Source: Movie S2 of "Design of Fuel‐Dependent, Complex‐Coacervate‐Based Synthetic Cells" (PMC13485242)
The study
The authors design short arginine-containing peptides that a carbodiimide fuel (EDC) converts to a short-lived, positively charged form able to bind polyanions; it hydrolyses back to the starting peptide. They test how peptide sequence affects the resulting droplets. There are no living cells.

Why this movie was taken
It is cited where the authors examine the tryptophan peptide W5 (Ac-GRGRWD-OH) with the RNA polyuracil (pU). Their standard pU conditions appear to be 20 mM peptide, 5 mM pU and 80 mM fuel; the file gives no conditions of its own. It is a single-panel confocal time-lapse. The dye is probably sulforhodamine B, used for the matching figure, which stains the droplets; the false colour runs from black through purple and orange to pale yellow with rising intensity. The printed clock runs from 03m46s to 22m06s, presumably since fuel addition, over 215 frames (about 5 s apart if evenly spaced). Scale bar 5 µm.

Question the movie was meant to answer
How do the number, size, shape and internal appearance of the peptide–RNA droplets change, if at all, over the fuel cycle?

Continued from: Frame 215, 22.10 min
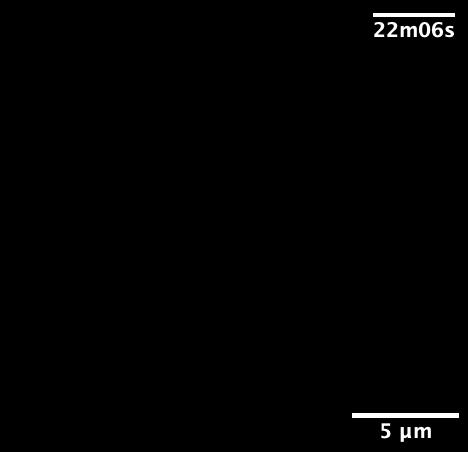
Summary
W5 peptide and polyuracil form membraneless droplets that probably last only while EDC activation keeps pace with hydrolysis. In related chemistry, EDC converts the aspartate to an anhydride, unmasking the arginines' positive charge so that the peptide can bind RNA (PMC13031873).

At 3 min 46 s the droplets were round, uniform and about 1–3 µm across. Fusion, often bridged by droplets settling from above, built larger ones, the biggest about 6.5 µm by 9 min, and merged droplets rounded within about 5–15 s. From about 8.5 min, neighbours touched and parted without clearly fusing, and some droplets until then fixed in place began to wander. Vacuoles appeared from about 10 min and filled nearly every droplet by 11 min, probably because weakened binding released water inside. They merged and swelled, turning droplets into foams and thin shells by 12–13.5 min. Shells deflated abruptly, one after another, between about 13.3 and 13.9 min. From about 14.2 min shells tore open while still shrinking, and fragmented; the last recognisable one was gone by 18 min 10 s, and specks had almost cleared by 20 min. The empty final frame is probably an acquisition artefact.

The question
The movie answers this clearly for appearance and only partly for number and chemistry. Droplets became fewer and larger by fusion, while settling later added more to the plane (3 min 46 s versus 9 min 25 s). Their uniform interiors became vacuolated (11 min 8 s), then hollow within thin rims (13 min 58 s). Round outlines gave way to arcs and fragments by 16 min 16 s, and no droplets remained by 22 min 1 s. One optical plane, with drift, settling and a focus shift near 7 min 30 s, cannot give true counts or total volume. Intensities cannot be compared across the brightness step at 13 min 58 s. Fuel and activated peptide were not measured, so hydrolysis as the cause is inferred. Related peptide–polyuracil droplets pass through fusion, vacuoles, swelling and fragmentation in the same order (PMC7560875).

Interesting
First, droplets stopped fusing about 1.5 min before vacuoles appeared, although later merging vacuoles showed their interiors still flowed. At the same time some settled droplets came loose, so contacts did not become rarer. Surface charge may have changed, weakening adhesion to glass and neighbours, or films between larger droplets may drain slowly. I am fairly sure of the stall, unsure of the cause. Zeta potential over time, varied salt and peptide:RNA ratio, and tweezer-driven fusion would test it.

Second, vacuoles arose in most droplets within about 50 s, despite differing sizes. This suggests a shared composition threshold, though laser heating or photochemistry could contribute. The paper's Movie S3, conditions unknown to me, shows vacuoles at nearly the same time in a roughly fourfold wider field, which argues mildly against a light effect. Confidence is moderate. Image unexposed fields at 11 min, vary fuel, and follow activated peptide by HPLC.

Third, individual shells lost up to about half their enclosed volume within 5–10 s, then stayed closed for a time. They may have vented through transient pores, as vacuoles in DNA droplets do (PMC10275875). The shrinkage is clear, the pores are a guess. Faster three-dimensional imaging, fluorescent dextran entry and added osmolyte could distinguish venting from rapid water loss or section shifts.

